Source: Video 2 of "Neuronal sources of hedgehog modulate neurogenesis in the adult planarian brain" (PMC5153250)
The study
The authors work with the asexual freshwater flatworm Schmidtea mediterranea (strain CIW4), which constantly replaces the neurons of its brain. They knock down genes by RNA interference, feeding worms bacteria that carry the RNAi construct mixed with liver paste (in general every third day, six feedings), and ask what homeobox transcription factors do in the nervous system.

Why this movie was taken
Nkx2.1, a homeobox transcription factor gene, came up in an RNAi screen for genes with possible roles in specifying neurons. This movie films whole, live nkx2.1(RNAi) worms; companion movies film control(RNAi) and arx(RNAi) worms. There is one panel, with several worms of different sizes in view. No fluorescent marker is described; the worms look brownish on a dark background. The red clock at top right runs from 00:00:00 to 00:00:15, read as 15 s. Magnification, scale and the time since the last feeding are not given for this movie.

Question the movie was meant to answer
How do nkx2.1(RNAi) worms hold their bodies and move, and does this differ from normal planarian locomotion?

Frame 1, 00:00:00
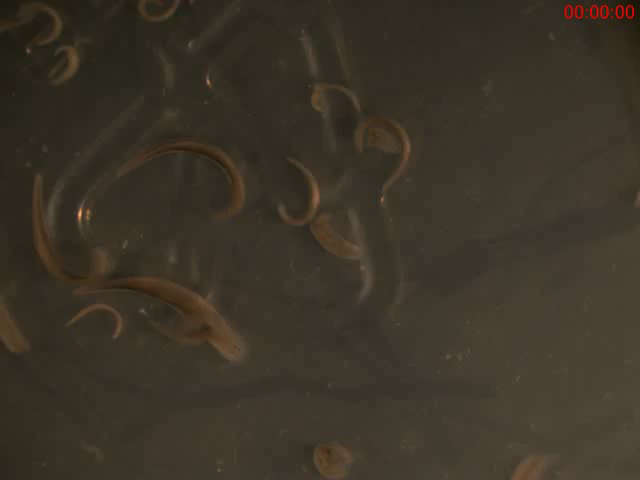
The system is the planarian nervous system driving a flat, soft body. In normal *S. mediterranea*, beating cilia on the ventral epidermis glide the animal over a mucus film [PMC4799839]. Circular, longitudinal and diagonal body-wall muscle and dorsal–ventral fibres [PMC11957544] set posture, steering and flattening, under control of the cephalic ganglia and paired ventral nerve cords. Because neoblasts constantly replace neurons, knocking down a factor such as nkx2.1 over repeated feedings could deplete a neuron class without any injury. The movie asks whether that loss disturbs posture and locomotion.

These worms already hold abnormal postures. A gliding planarian should lie flat and fairly straight, ventral side down, as worms in the companion control movie do, but most animals here, large and small, bend into arcs, hooks or C-shapes. The large arched worm and the small hooked worm are roughly eight to seventeen times as long as wide, against four to five times in gliding controls, so they are probably tipped onto an edge. In an edge-on worm, the muscle shortened along the inside of the bend would lie on the dorsal or ventral face, not along one lateral margin. A few bodies show a broader surface, so the posture varies between animals.

Uneven muscle tone from faulty neural control is my guess. One still cannot exclude turning, a reaction to light or handling, or worms at the water surface, nor show whether the cilia still propel them.

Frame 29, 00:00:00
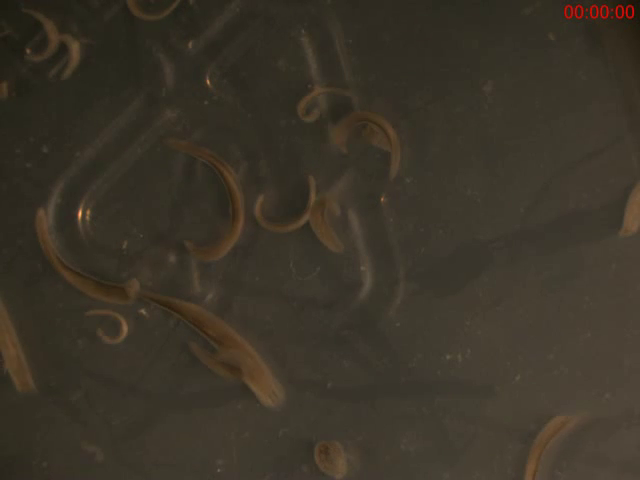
The worms' propulsion still works, but their bent bodies send many of them along curved paths. The large arched worm and the smaller C-shaped worm slide along their own arcs, the tail following where the body lay, so they circle rather than advance straight. The large animal with eyespots visible glides steadily head-first on a much straighter course. Displacement is smooth, without obvious waves of shortening and lengthening, which fits ciliary gliding more than muscular inching, though the cilia cannot be seen.

The bend is therefore probably a problem of muscle tone or its neural control rather than failed propulsion. It is not rigid: the small hooked worm below the large pair coils one end nearly into a loop, then loosens it, so its muscle is actively contracting and relaxing. The worm behind the eyespot-bearing animal keeps its leading end raised or twisted as it advances. Avoidance turning among crowded neighbours remains possible over under a second of clock time.

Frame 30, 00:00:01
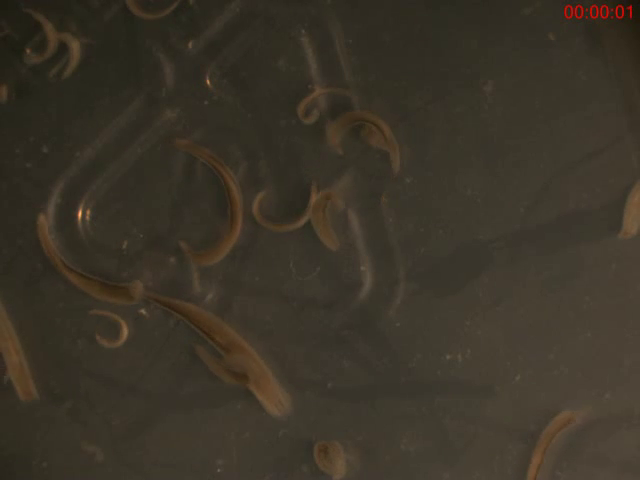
The worms keep gliding while holding their bends, so propulsion and abnormal posture coexist in the same animals. The large arched worm slides along its own arc, its lower end leading as its upper end draws after it. The C-shaped worm and the small hooked worm also shift along their curves with little change in curvature. A contraction that persists while the body advances looks more like sustained, unequal muscle tone than a brief turn, though one second is short.

The eyespot-bearing animal shows that the defect can vary along one body. Its head region is broad and apparently flat as it advances, whereas its rear half stays narrow and seems rolled partly onto an edge. Its ventral cilia may therefore grip the substrate mainly at the front, with the rear towed behind. The follower advances too, its blunt leading end still lifted or twisted. Faulty neural control of flattening is my guess; the frames cannot separate it from a defect in muscle or adhesion.

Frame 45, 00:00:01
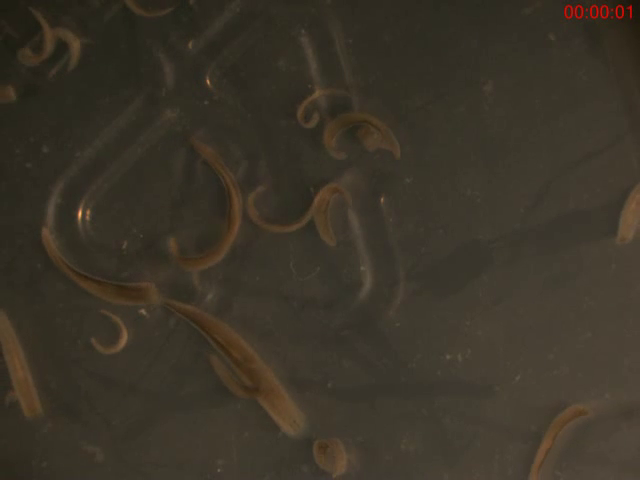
The curved worms keep sliding along their own arcs, and several now tighten the bend at the leading end. The large arched worm draws its tail forward along the curve while its leading tip hooks further inward. The arched worm beneath the looped one does much the same, its leading end curling under as the opposite end is pulled up. The worm beside the C-shaped animal bends one end over into a hook. So body-wall muscle is actively remodelling posture, probably shortening more on the inner side, on top of continuing propulsion. Recurrent inward bending in separate animals favours biased muscle control over a single collision or turn, although contact with neighbours could contribute.

The eyespot-bearing worm and its follower glide on with their narrow or twisted regions persisting. A small body pressed against the large worm's flank, probably another worm, moves forward with it; whether it is carried or gliding itself is unclear.

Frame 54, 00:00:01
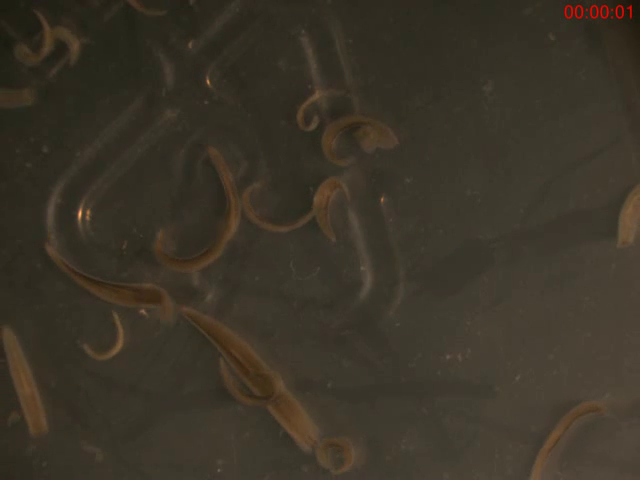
The small body beside the large eyespot-bearing worm now shows itself to be a separate, actively moving worm: its leading end curls across the larger animal's body and bulges beyond the opposite margin, while its tail still trails along the first flank. It is therefore not simply being carried. Its hooked turn, like the others', probably reflects stronger muscle shortening on the inner side, though contact with the larger body could also trigger or guide it.

The follower's lifted front end bends sharply to one side just behind the large worm's tail, while its rear keeps its gentle arc. This turn could be ordinary contact avoidance, so it is weak evidence for a defect. The large arched worm is better evidence, because it keeps circling with no obvious neighbour at its curling tip. Two worms near the edge of the dish view glide nearly straight, so the bent posture is variable rather than universal, and propulsion is intact in both straight and curved animals.

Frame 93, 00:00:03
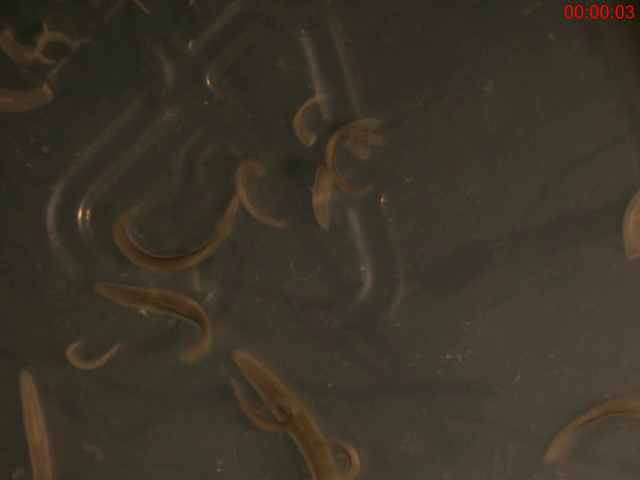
The worms' bends now outlast the situations that might have explained them. The follower's leading end keeps turning after the large worm's tail has moved away, and the rest of its body feeds through the hook until the front points partly backward. Contact may have started that turn, but it is less likely to be what sustains it.

The large arched worm and the small isolated C-shaped worm both slide on around their arcs without straightening, the small one with nothing touching it. They turn one way, whereas the arched worm beneath the looped animal turns the other way, so a shared directional cue such as light does not easily explain the circling. Each probably holds longitudinal muscle shorter on one side, which in an edge-on worm would be the dorsal or ventral face. Its turning sense may then depend on which edge it has tipped onto.

The eyespot-bearing worm behaves differently. Its head meets a tightly coiled worm, veers aside and glides on, while its creased rear opens into a broad, flat tail. This looks like ordinary contact steering with flattening restored along the body. The nearly straight worm at the dish edge also keeps gliding, so propulsion looks spared. Whether lost neurons cause the biased tone remains inference.

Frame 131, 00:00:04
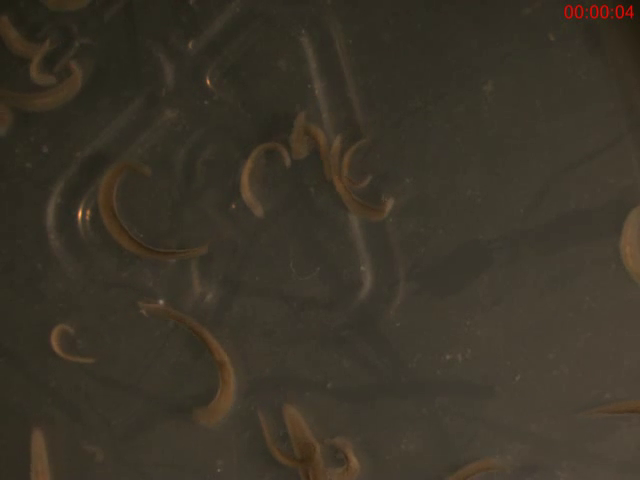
The follower's bend is sustained but adjustable: its sharp front hook opens into a wide arc as the animal glides on, its tapering rear drawn along behind. Its body also looks narrower by the end, so it has probably rolled further onto an edge while longitudinal muscle along the inner side partly relaxed. The worm still does not straighten, which suggests a persistent bias in tone more than a locked contraction.

The large arched worm and the isolated C-shaped worm keep circling head-to-tail along their curves, now through a further sixth to a quarter of a turn, without visible inching waves. The small hooked worm beside the arched one circles in the same sense as both, while the long hooked worm beyond it still turns the opposite way.

The large eyespot-bearing worm slides forward past the small worm curled across it. The small worm's loop travels the same way at a little over half the speed, so it is gliding more slowly or being dragged, and contact may help hold that particular curl. Propulsion thus remains effective; the neuronal cause remains inference.

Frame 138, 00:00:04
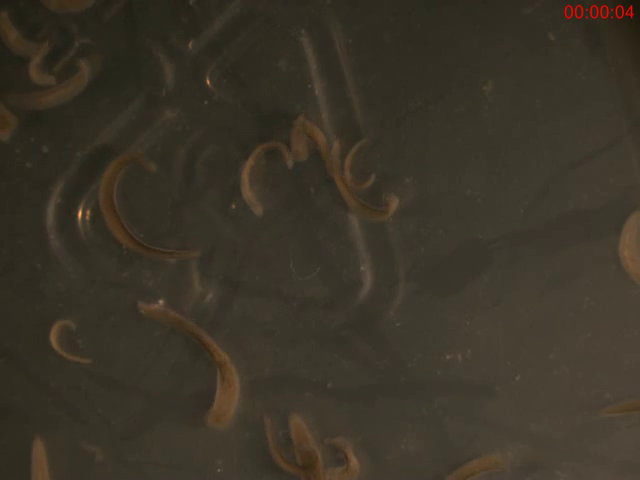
The follower is changing posture more than position, beginning what looks like a righting movement. Its blunt front half swings outward, unhooks and becomes about a quarter wider, while its tapering rear end stays almost in place. The muscle along the inner side has probably relaxed at the front, letting that region roll back toward lying flat. The middle stays bent and narrow, with a dark fold where it meets the broader front, so the body is probably twisted there. In the companion control movie, an overturned worm rights itself in the same order: its head end settles first, with a twisted waist behind it. Flattening is therefore recoverable, which argues against a fixed deformity. The change appears in one image update, so it need not be an abrupt jerk.

The large arched worm, the isolated C-shaped worm and the small hooked worm keep creeping around their arcs in the same sense, while the straighter worms slide on. Propulsion still looks spared. Which face of the follower is uppermost cannot be seen, so an ordinary steering correction remains possible.

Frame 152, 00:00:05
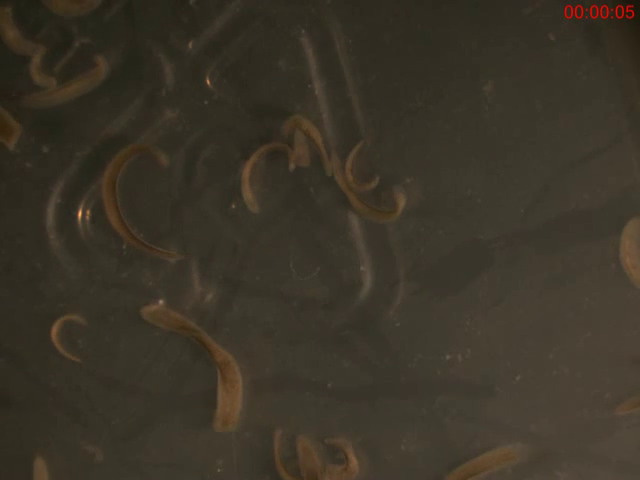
The follower is now flattening at both ends while its middle stays twisted. Its blunt front straightens into line with the broad region behind it, and its rear opens from a narrow taper into a paddle while staying almost in place. Between them, a narrow waist with a dark fold persists roughly 40% of the body length from the tail. The two broad ends are therefore probably turned relative to each other about this twist, as in a control worm partway through righting, where the front has settled and the rear has yet to roll over. Because the rear stays put as the front straightens, this is mostly reshaping, perhaps with the tail adhering, rather than gliding.

The large arched worm and the isolated C-shaped worm slide on, the thin tail drawing in as the opposite, thicker end curls forward. The small C-shaped worm beside the long hooked one appears to circle the opposite way, again weakening a shared directional cue. Straighter worms still glide out of view, so propulsion looks spared; the neuronal cause remains inference.

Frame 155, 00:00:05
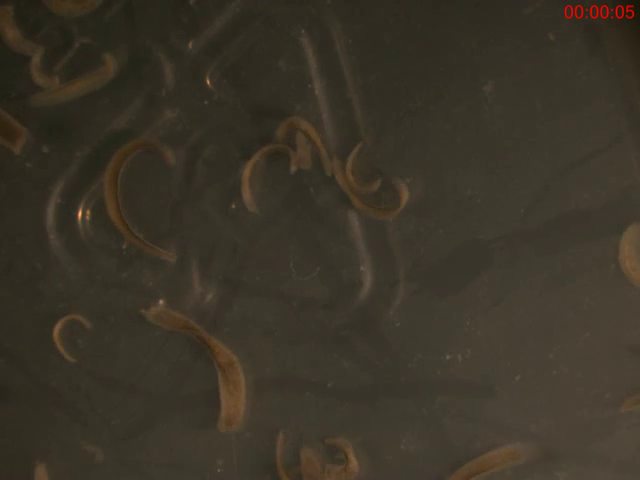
The worms keep gliding while each holds its bend, with both ends advancing together. The large arched worm and the isolated C-shaped worm each push the curled end forward and draw the thin tail in by a similar amount, with no sign of an inching wave. The hooked worm behind the arched animal also carries its bent front forward as its tail follows.

The long hooked worm and the small C-shaped worm beside it advance in the opposite rotational sense to the arched worm. A bias within each animal therefore explains the circling better than one common cue, although these two are touching or nearly so.

The follower's broad, flattened front reaches a little further back and the dark fold fades, so the twist is probably starting to pass toward the tail. Its rear narrows to a small point that lags as the body shifts, perhaps because the tail still adheres to the substrate.

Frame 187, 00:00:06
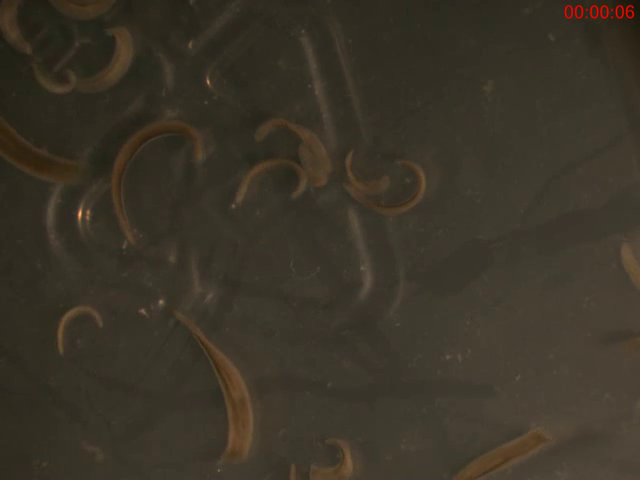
The follower completes most of its untwisting and goes back to travelling. The narrow waist passes from the middle of the body back into the tail, leaving everything in front of it broad, while the lagging tail tip finally draws away, so any adhesion there has probably released. The tail itself is now a long taper with a dark crease, the last part still rolled or folded. A control worm righting itself passes through the same stage, with a flat front and a thin, twisted tail, before gliding off. At least one nkx2.1(RNAi) worm can therefore still produce a front-to-back flattening sequence, whether or not it began fully overturned.

The large arched worm and the isolated C-shaped worm keep sliding around their arcs, while the long hooked worm beside the small C-shaped one circles the opposite way. The hooked worm behind the arched animal differs: its front curls tighter while its rear swings outward instead of following, so muscle is reshaping it as it moves. Contact with the looped neighbour may contribute. A broad worm entering the view glides farther than the arched worm, so propulsion remains effective; the neuronal cause is still inference.

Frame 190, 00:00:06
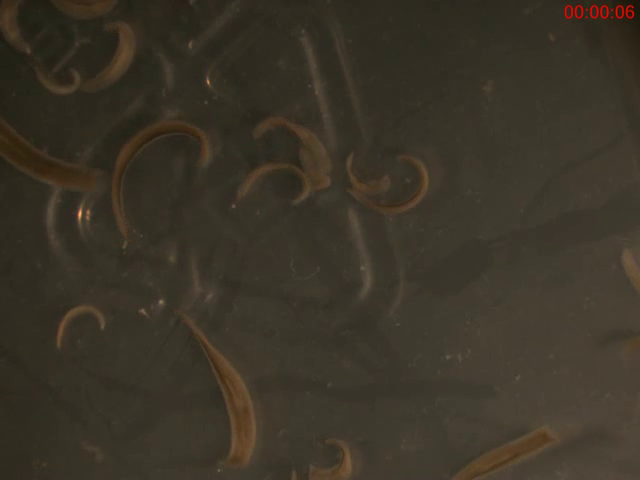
The worms keep gliding, but their front and rear ends do not always stay on the same track. The large arched worm slides its curled front onward while its thin tail swings outward instead of retracing the arc. The muscle holding the inner side short has therefore probably relaxed near the tail, showing again that the bend is adjusted along the body. Passive swinging of a poorly attached tail would look similar.

The small hooked worm behind it pushes its bent front onward while its tapering tail stays almost in place. Slight stretching is likely, perhaps with the tail still adhering, so this step is not pure gliding.

The isolated C-shaped worm moves both ends along its curve as before, and the follower advances with its tail still narrow and creased behind a broad body. The broad worm again covers the most ground, its front closing on the arched worm's outer flank, so any later turn by either could be contact avoidance.

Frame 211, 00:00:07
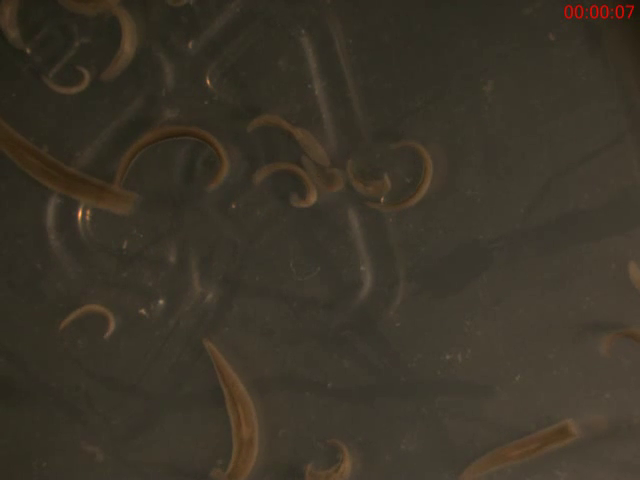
The worms' bends persist where bodies cross, as the broad worm glides straight across the arched worm's tail and neither animal visibly turns away. The broad worm's front reaches the tail, covers it and emerges inside the arc, while the arched worm keeps drawing its tail forward and advancing its curled front. Depth is not resolved, so they may not have touched; if they did, contact did not redirect the curve, and an internally maintained bias in muscle tone fits better than avoidance.

The small hooked worm now shortens further along its inner side, rolling its front into a tight hook. Its tail pulls away from a bright speck that stays behind, so any adhesion there was temporary, and the speck may have made the tail seem more fixed than it was. The crumpled shape beside it comes apart into a tapered strip and a second curled body, so it was at least two overlapping worms, not one animal twisting.

The isolated C-shaped worm keeps circling and the straighter worm keeps gliding, so propulsion remains effective; the neuronal cause is still inference.

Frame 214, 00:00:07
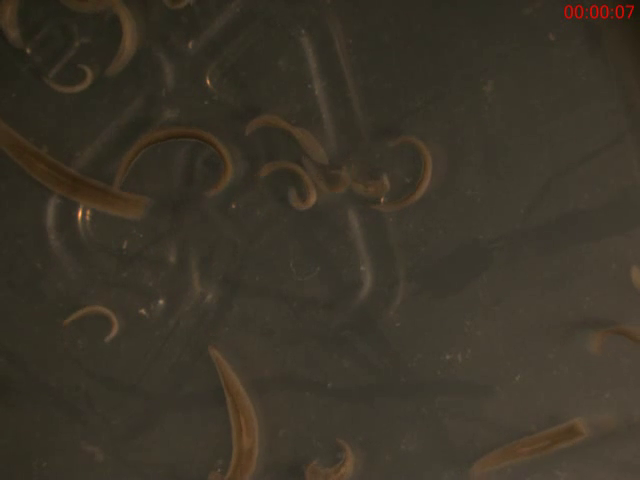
The hooked worms are still coupling propulsion to an inward bend, and the small one beside the arched animal shows it best. Its tail slides forward along its own arc while its front rolls further back into the hook, so ciliary gliding probably feeds the body into a curve that shortened inner-side muscle keeps tightening. Nothing clearly touches the curling tip, so local contact is not needed to maintain this turn.

The small C-shaped worm beside the long hooked one seems to fold its outer limb down beside its neighbour's broad end. This is faster reshaping than its earlier circling, but another worm's end slides across it here, so contact or confusion of their outlines could contribute.

The arched and isolated C-shaped worms creep around their arcs, while the broad worm glides farther, straight past the arched worm's tail. The follower also advances smoothly, its narrow tail trailing. Propulsion therefore remains effective alongside variable posture; the neuronal cause is still inference.

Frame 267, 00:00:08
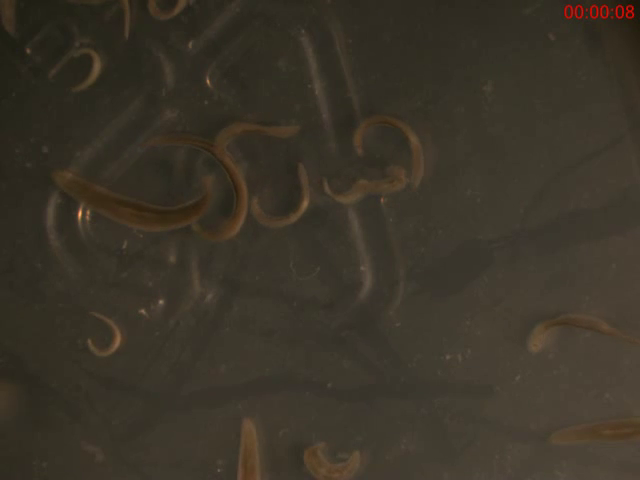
The broad worm switches from straight gliding to a bent posture, so curvature is a state that worms enter rather than a fixed body shape. One corner of its front turns inward first, before reaching the arched worm's front. The front then narrows and hooks as the body slides behind it, probably because longitudinal muscle shortens along that margin and tips the front onto its edge. Its flank had crossed the arched worm's tail just beforehand, so a delayed response to contact is possible.

The small hooked worm and the isolated C-shaped worm each tighten their curl, then open it into a wider arc while circling on. Their tone therefore fluctuates around a lasting bias. The arched worm circles the same way, and the long hooked worm still circles oppositely.

A worm entering at the side glides in as a narrow hook, then its front broadens until dark spots, probably eyespots, show, with a narrow waist behind. Its head end has probably settled dorsal side up while its trunk is still twisted, the same front-first order as in the follower. Propulsion persists; the neuronal cause remains inference.

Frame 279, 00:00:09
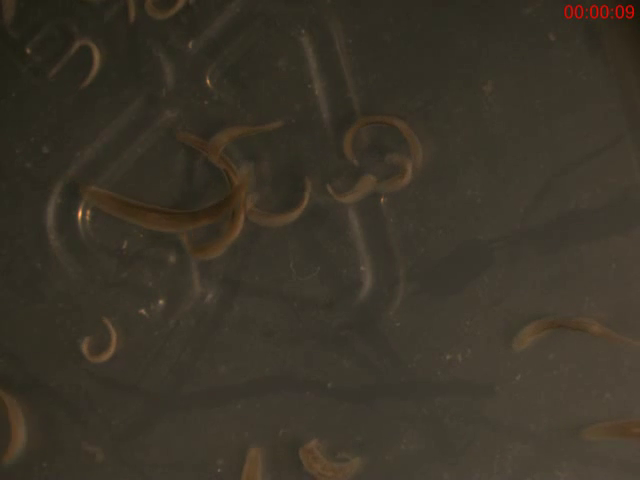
The broad worm glides over the arched worm without straightening. Its bent front crosses the arched body and comes out beside the small hooked worm, while its tail follows by a similar distance. The arched worm also keeps advancing, drawing in its tail as its front pushes on. Neither stalls, so propulsion survives the bend and the crossing. Since the broad worm began bending near the arched worm, contact may still have prompted the turn.

The isolated C-shaped worm is the cleaner evidence. With nothing touching it, it slides its tail along the arc while its thicker front rolls tightly inward, reversing its recent widening. Inner-side muscle has probably shortened again, so tone swings around a lasting bias.

The worm at the side instead relaxes its front hook into a shallow arc as it advances, its front staying broad and its rear still narrow, as if flattening were spreading backward from the head. The long hooked worm still circles the opposite way. Its wavy neighbour now shows two sharply separated curves, so it is probably two overlapping worms. The neuronal cause remains inference.

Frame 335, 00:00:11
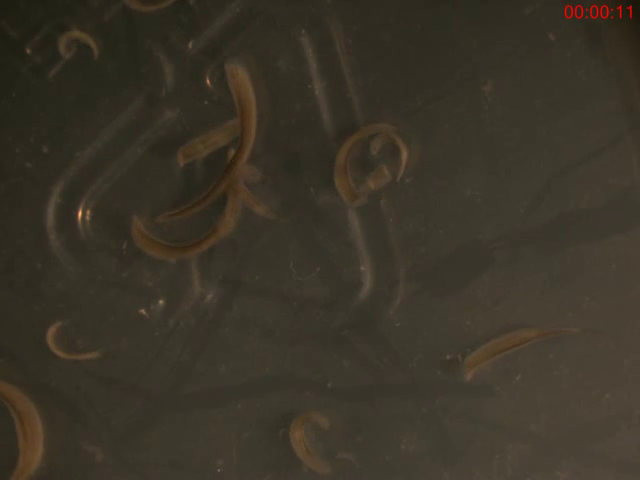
The broad worm glides clear of the arched worm while its front hook relaxes into a shallow arc, its tail sliding through the crossing behind. Its bend near the arched worm was therefore transient and looks more like a steering or contact response than a lasting bias. The arched worm keeps circling: its tail withdraws beneath the others and its leading end hooks upward again, so its inner-side muscle probably stays shortened.

The worm crossing the arched worm's tail slides free, and its blunt front straightens and flattens into a broad strip. These worms can still recover a flat posture, at least briefly, which argues against a fixed deformity. The isolated C-shaped worm reopens its tight curl while circling on, as fluctuating tone would predict.

The long hooked worm still turns the opposite way, now almost ringing two neighbours: the small C-shaped worm, curling in the same sense as itself, and a blunt-ended worm that slides into the ring. These are clearly separate animals, so the earlier wavy shape was two worms overlapping. Propulsion persists throughout; the neuronal cause remains inference.

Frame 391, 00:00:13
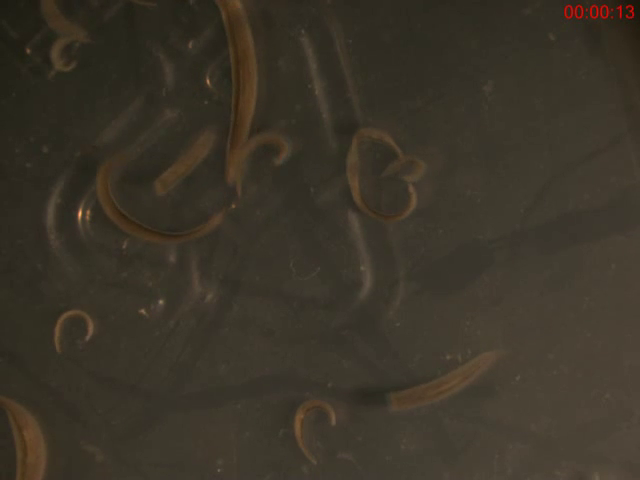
The worms are separating into two kinds of glider: some relax and flatten, while others keep circling. The broad worm draws its tail clear of the overlap and straightens as it leaves the arched worm, so its bend was a temporary turn. The worm near the side changes from a narrow, creased arc into a broad, nearly straight body while gliding steadily on. Its inner-side muscle has probably relaxed, letting it finish settling ventral side down.

The arched worm keeps its arc after the broad worm has left, and the isolated C-shaped worm closes almost into a ring, then reopens while circling on. This fits fluctuating tone around a lasting bias. The lower C-shaped worm narrows into a thin hook without a neighbour at its tip, so it has probably rolled onto an edge.

The long hooked worm still circles oppositely, its tail now overlapping the small C-shaped worm so that the pair look like one closed ring. The blunt-ended worm inside pushes its front across that ring and starts to curl outside it, in the other rotational sense. The movie cannot test the neuronal cause.

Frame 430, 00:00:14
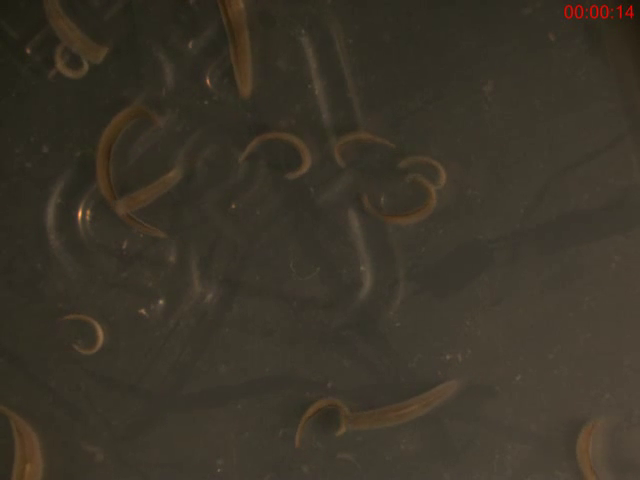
The worms keep circling on persistent bends, and the closed ring comes apart. The small C-shaped worm, now the upper arc, and the long hooked worm, now the lower arc, slide away from each other and open a gap. With the blunt-ended worm, whose front has looped outside the ring, three curved animals separate here; both arcs still advance in the opposite sense to the arched worm, while the blunt-ended one bends the other way.

The arched worm draws its tail in while its leading end hooks further inward. The straight, flat worm inside the arc pushes its front over the arched worm's rear, yet neither visibly stalls or bends, so this crossing does not obviously set the curve. The isolated C-shaped worm turns through roughly a quarter circle, touching nothing. The small hooked worm widens its arc after clearing the departing broad worm. Inner-side muscle tone probably rises and falls while ciliary propulsion continues; whether lost neurons bias that tone remains inference.

